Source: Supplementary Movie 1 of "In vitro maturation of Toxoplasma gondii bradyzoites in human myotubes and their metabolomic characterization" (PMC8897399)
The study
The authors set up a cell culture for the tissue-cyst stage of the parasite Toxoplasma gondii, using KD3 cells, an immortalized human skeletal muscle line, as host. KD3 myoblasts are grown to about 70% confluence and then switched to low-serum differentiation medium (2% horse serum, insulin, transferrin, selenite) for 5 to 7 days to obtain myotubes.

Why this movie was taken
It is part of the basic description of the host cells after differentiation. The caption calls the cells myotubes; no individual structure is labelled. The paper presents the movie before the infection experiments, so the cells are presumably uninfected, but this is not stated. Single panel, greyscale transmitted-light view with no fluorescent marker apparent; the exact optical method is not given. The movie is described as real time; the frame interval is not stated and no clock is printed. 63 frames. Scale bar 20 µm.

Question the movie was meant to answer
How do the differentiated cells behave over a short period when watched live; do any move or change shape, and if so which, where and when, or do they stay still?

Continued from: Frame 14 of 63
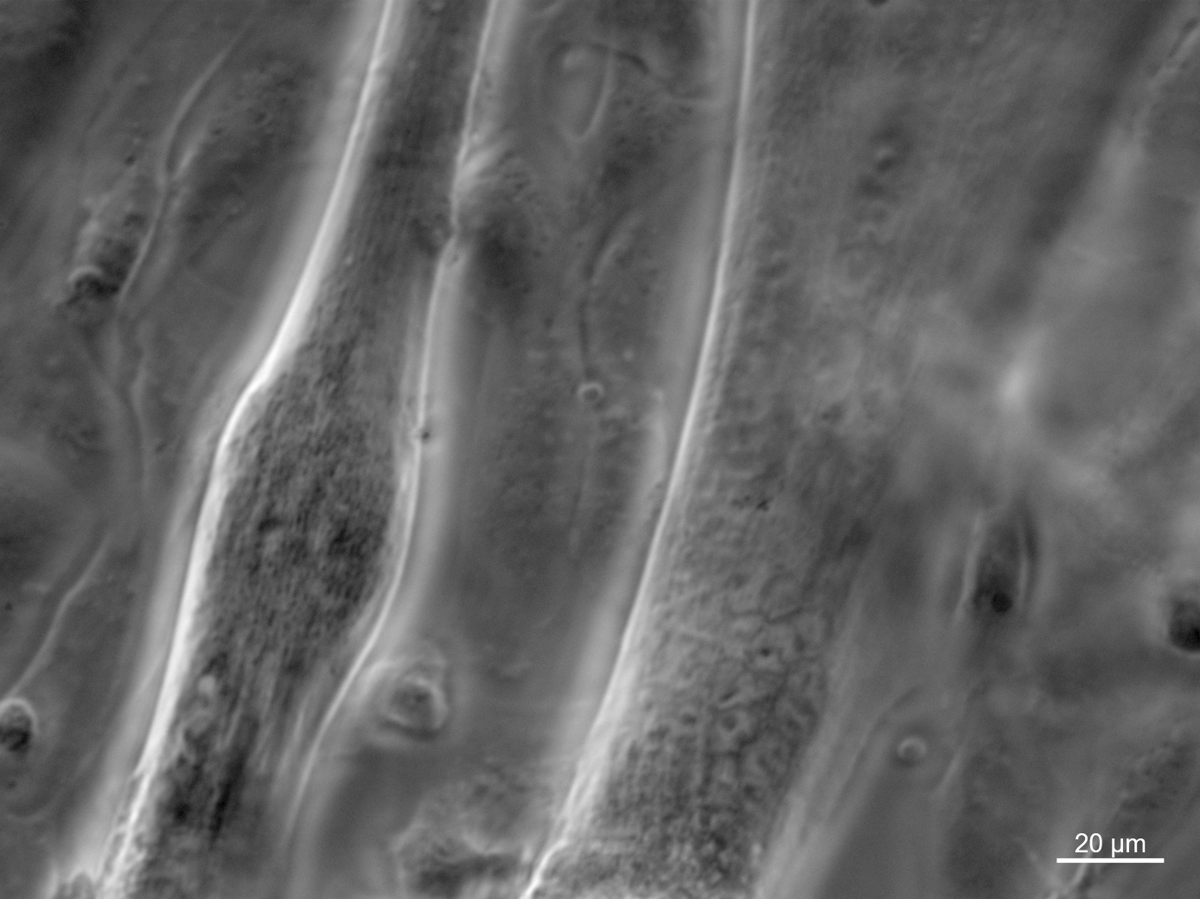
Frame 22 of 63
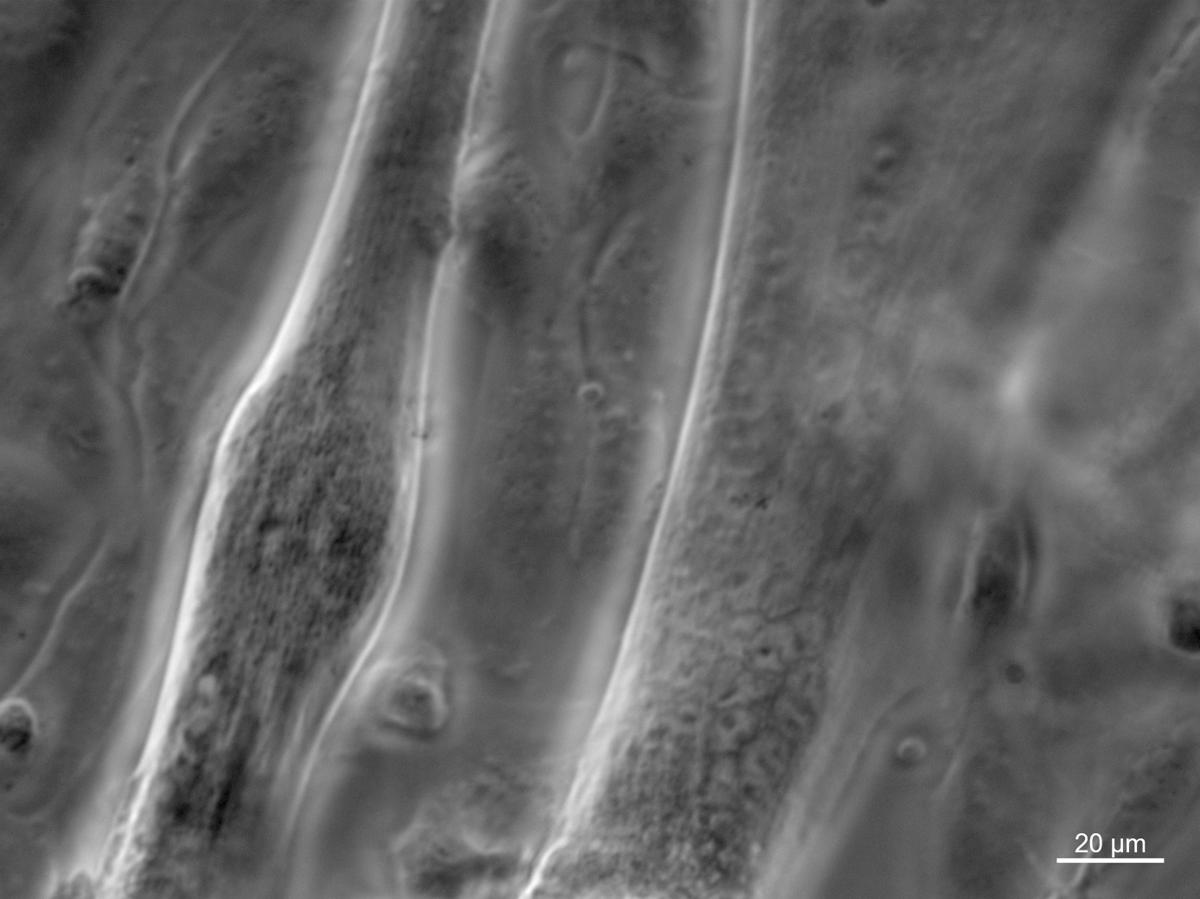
The right myotube rests through frame 20 and then contracts again at frame 21, about eight frames after its previous twitch. Its paired dark specks move about 0.5 µm toward the upper end of the cell and its long edge bows outward by about 0.4 µm. The left myotube shifts faintly in the same frame, by about 0.25 µm at the outer shoulder of its swelling. At frame 22 both are still displaced, so this contraction is held longer than the last, or two twitches follow too closely to be separated at this sampling. Sustained or repeated calcium release would do either, but calcium is not measured.

The dark point that passed over the spindle-shaped cell travels about 13 µm in eight frames, in one direction at a nearly even pace, and passes beyond that cell's outline, which does not move. It is most likely a free particle or vesicle drifting in the medium over the cells. Transport along a thin, unseen process remains possible. Its steady pace does not change when the myotubes jump, so flow in the medium is not what moves them.

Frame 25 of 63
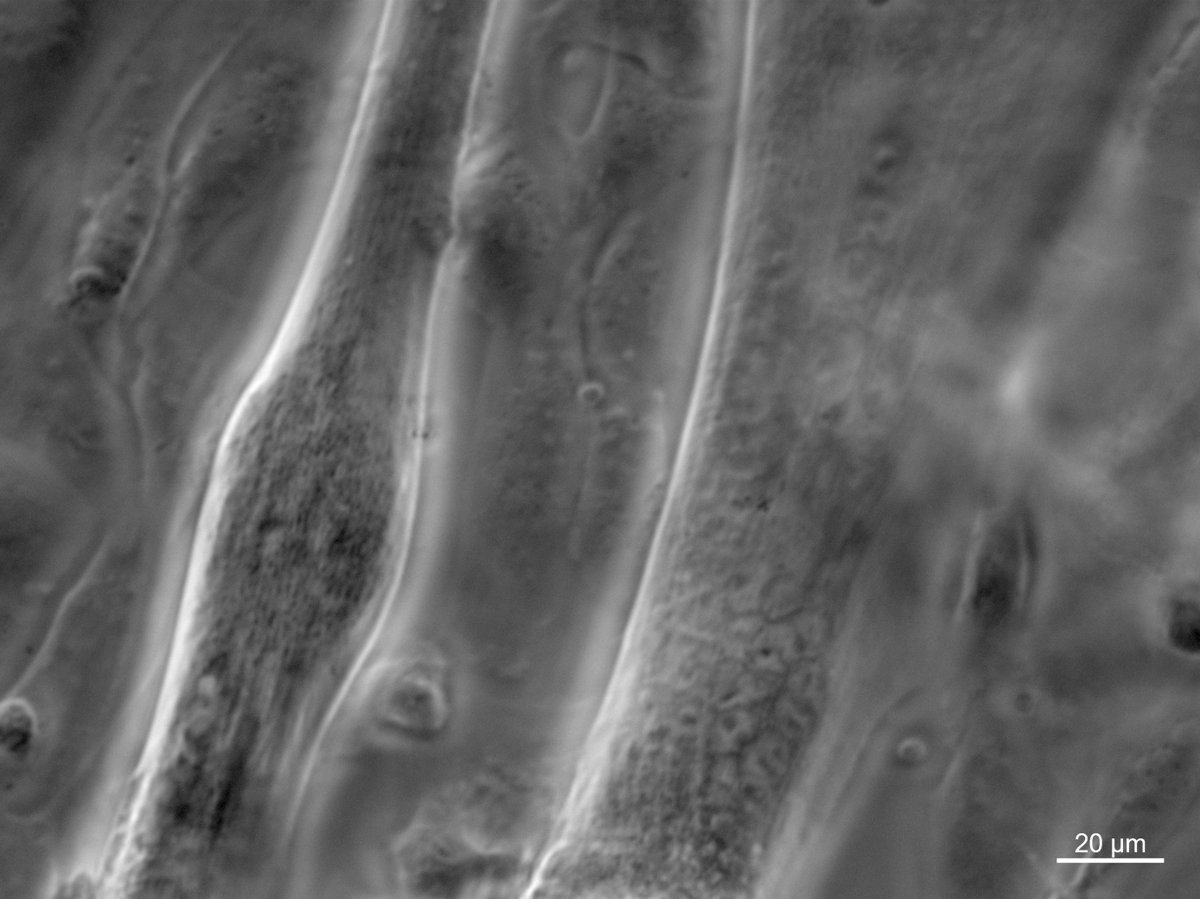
The right myotube tightens slightly further at frame 23 and then relaxes. Its paired dark specks reach about 0.65 µm from rest, return to within 0.1 µm at frame 24 and stay there at frame 25; the long edge eases back with them. The left myotube's swelling follows the same course at roughly a third of the size. The contraction therefore lasted about three frames and ended within one, which suits a brief burst of calcium release, or a few fused twitches, followed by reuptake and elastic recoil.

The free particle that left the spindle-shaped cell keeps going in the same direction, about 5 µm in three frames and close to its earlier pace. It also fades from a solid dark spot to a pale ring, as expected if it is changing height relative to the focal plane. A second, smaller speck, over the thin cells between the two myotubes, moves roughly the same way by about 2 to 3 µm, while the cells beneath it stay still. A shared direction over separate cells favours debris or vesicles carried by slow flow in the medium over transport along a cell process.

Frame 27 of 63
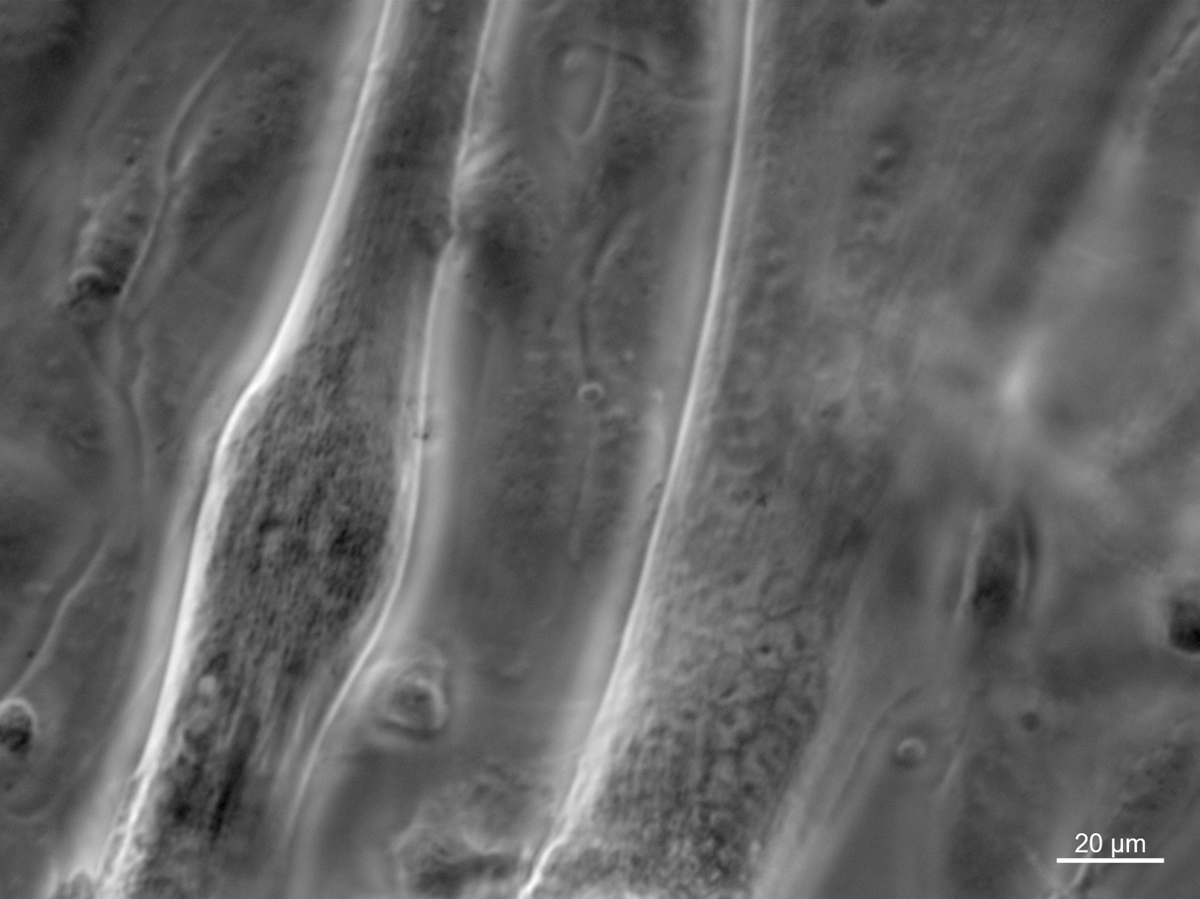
The right myotube contracts again, more strongly than before. It is at rest at frame 26; by frame 27 its paired dark specks have moved about 1 µm toward the upper end of the cell, the mesh in its lower part has moved about half a micrometre the same way, and its long edge has bowed outward by about 0.7 µm. Movement is largest in the middle of the visible segment and falls off toward the upper end. The stretch between therefore shortens and thickens, as myosin pulling within it would do. A simple tug from beyond the upper end should instead move that end most.

The left myotube moves in the same frame, by about 0.4 µm at the outer shoulder of its swelling and 0.2 µm inside it, with its upper neck drawn toward the swelling. The ring-shaped body and flatter cells between stay put, so neither a stage shift nor refocusing explains this. The two cells move in different directions, which suits two synchronous contractions better than one cell dragging the other. In rat cultures, spontaneous firing can be nearly synchronous across myotubes, through electrical coupling or because branches belong to one cell (PMC5095645); either could apply here, but voltage is not recorded.

The drifting particle advances at its earlier steady pace, unrelated to this sudden change.

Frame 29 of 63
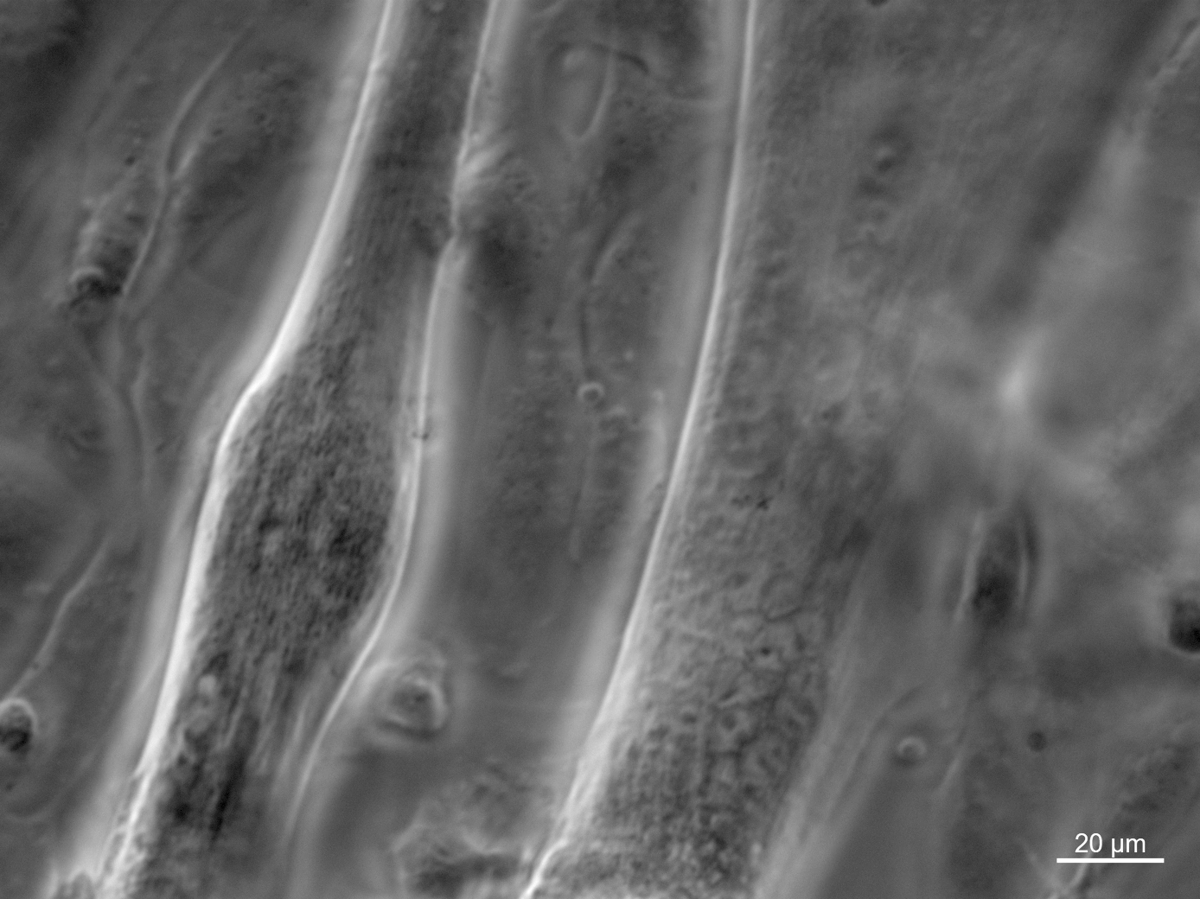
The right myotube reaches its peak at frame 28 and then relaxes. Its paired dark specks travel a further 0.2 to 0.3 µm toward the upper end, to about 1.2 µm from rest, before sliding back about 0.9 µm by frame 29, while the lower mesh returns and the long edge eases inward by about 0.6 µm. The twitch thus rises over up to two frames and mostly reverses in one, leaving a residue of about 0.3 µm.

Relaxation probably follows calcium being pumped back into the sarcoplasmic reticulum, so that myosin detaches and elastic elements return the cell toward its resting shape, though none of this is labelled.

The left myotube also peaks at frame 28. The outer shoulder of its swelling moves about 0.6 µm, its neck shifts toward the swelling and the swelling's inner side bulges toward the thin cells by about 0.3 µm, before most of this reverses at frame 29. Neck and swelling drawing together while the swelling widens looks like local shortening, so this cell is probably contracting as well, more weakly. The free particle drifts on at its usual pace, which argues against a surge of flow moving either cell.

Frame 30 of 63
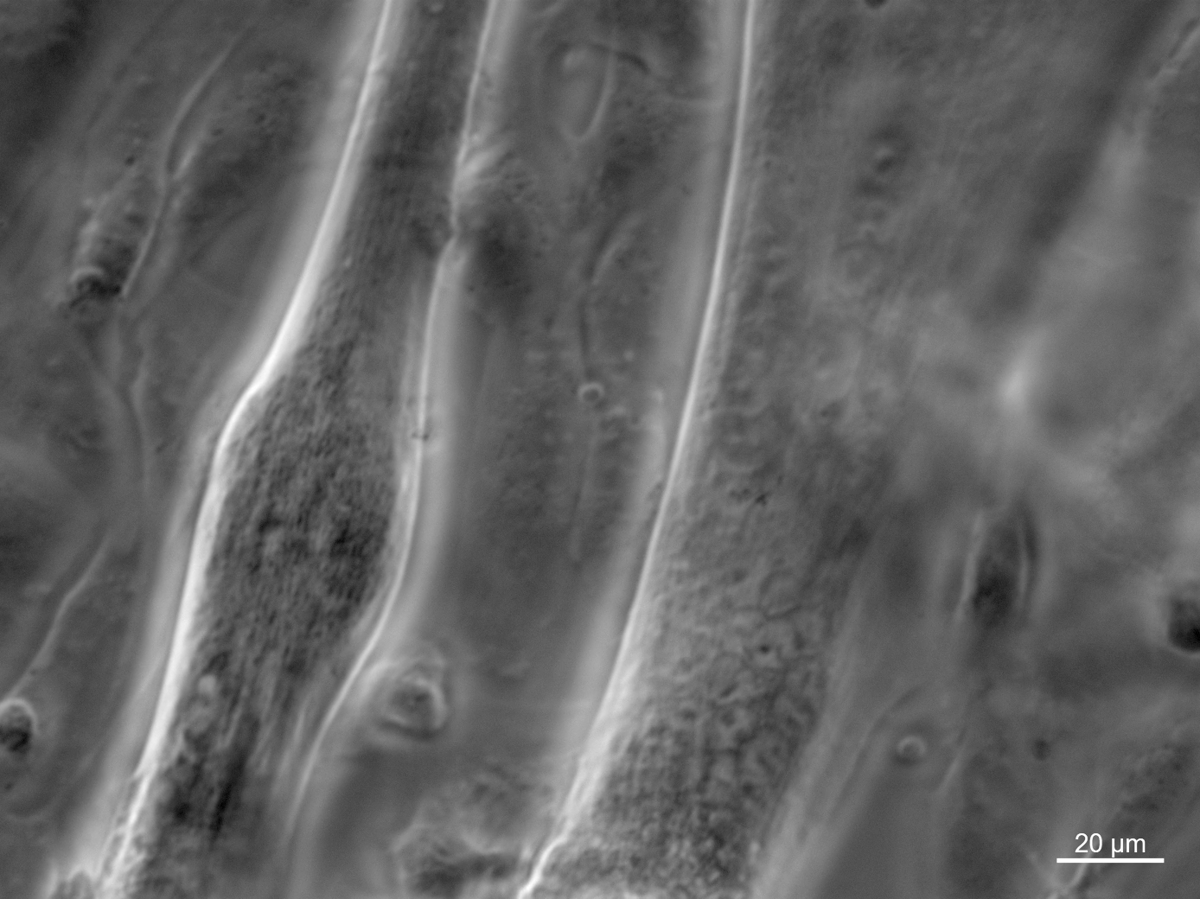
The right myotube contracts once more before fully recovering. Its paired dark specks move about 1 µm toward the upper end of the cell, back to about 1.3 µm from rest, the mesh in its lower part shifts with them, and its long edge bows outward by about 0.7 µm. This onset comes three frames after the previous one, and the movement has the same direction and pattern, so the same myofibrils are probably being re-engaged by a second calcium release.

The left myotube contracts in the same frame, with about 0.6 µm of movement at the outer shoulder of its swelling and 0.3 µm inside it. Repeated agreement in timing makes a shared trigger, or a connection outside the field, more likely than chance. The small round body on the thin cells between stays in place and sharp, so a stage shift or general refocusing is unlikely.

The free particle advances about 2 µm at its usual pace, so there is no sign of a flow surge behind the movement.

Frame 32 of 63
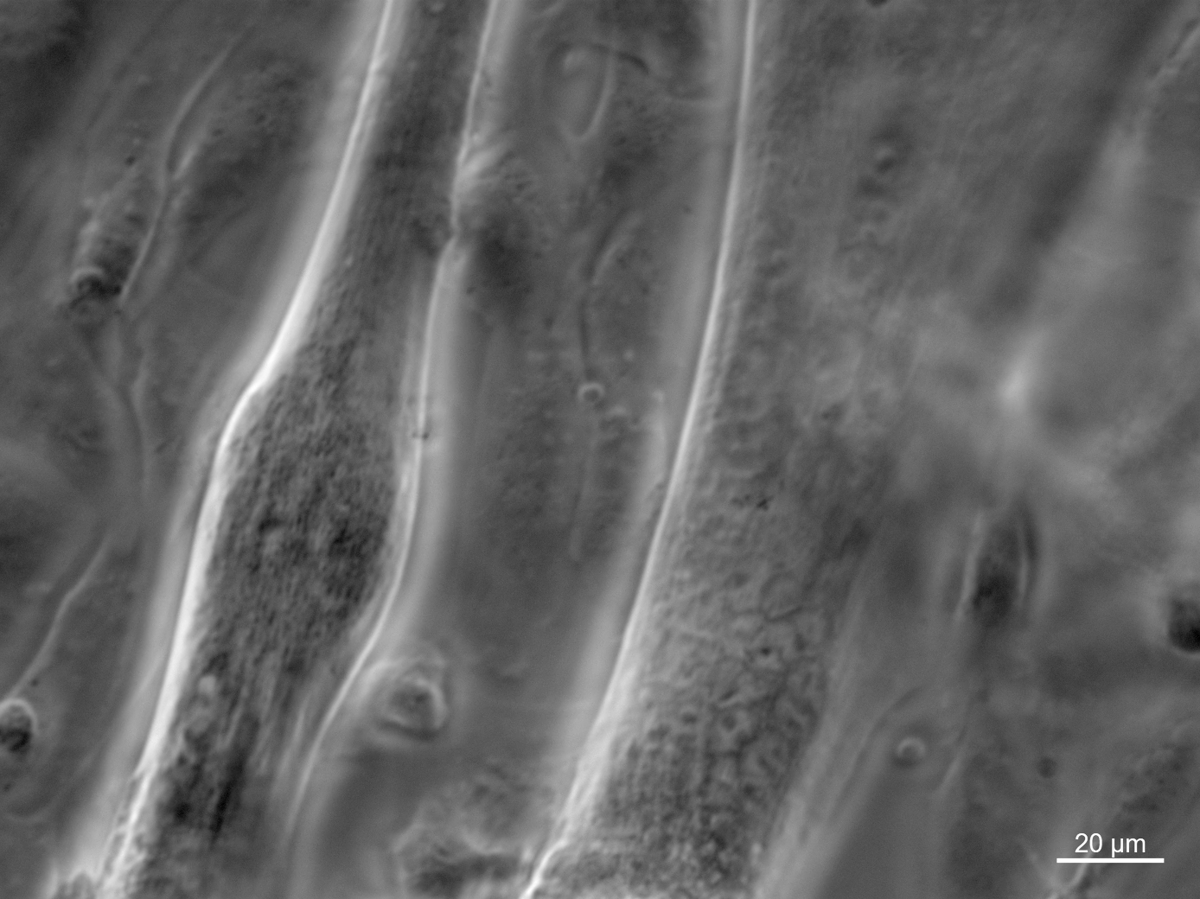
The right myotube relaxes from this contraction more slowly than from the one before. Its paired dark specks are still about 0.9 µm from rest at frame 31 and about 0.3 µm at frame 32, with the lower mesh and long edge easing back in step. A contraction that starts before the last has fully cleared may leave more calcium to be pumped back, but that is a guess, and sampling this coarse could also have missed a small extra twitch.

The left myotube relaxes on the same schedule: its shoulder and the granules in its swelling return part-way at frame 31 and most of the way by frame 32. Quick onset, more gradual return and the same path back and forth suit active contraction followed by elastic recoil; creep or a single jolt would not repeat.

The free particle keeps drifting one way, by about 4 µm, whereas the contents of both myotubes have reversed direction, so steady flow does not explain their movement.

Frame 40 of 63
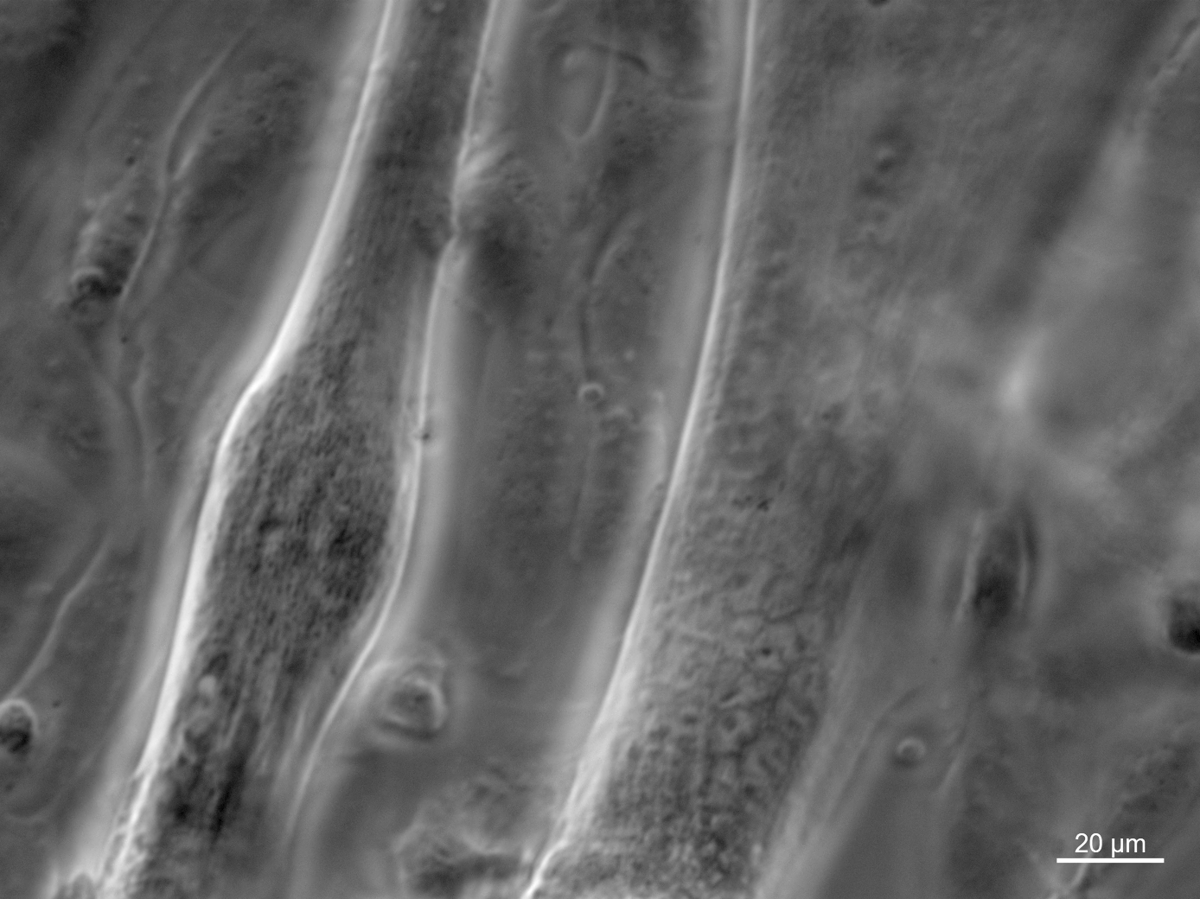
The right myotube keeps twitching, but more weakly. After settling to about 0.2 µm from rest at frame 33, its paired dark specks jump about 0.3 µm toward the upper end at frame 34 and about 0.5 µm at frame 39, each time returning most of the way in the next frame. The long edge bows outward by about 0.3 and 0.4 µm with them. These shifts lie far above the flicker of quiet frames and repeat the earlier pattern, so they are probably small twitches. The left myotube follows at about 0.1 µm in both frames, near the limit of what can be detected.

Onsets now come every three to five frames, at varying strength. Variable calcium release, or fewer myofibrils recruited, could make a twitch weaker; neither is measured.

The free particle keeps drifting at close to its earlier pace, about 10 µm by frame 37, without any jump at frame 34. Drift in the medium therefore continues independently of the cells.

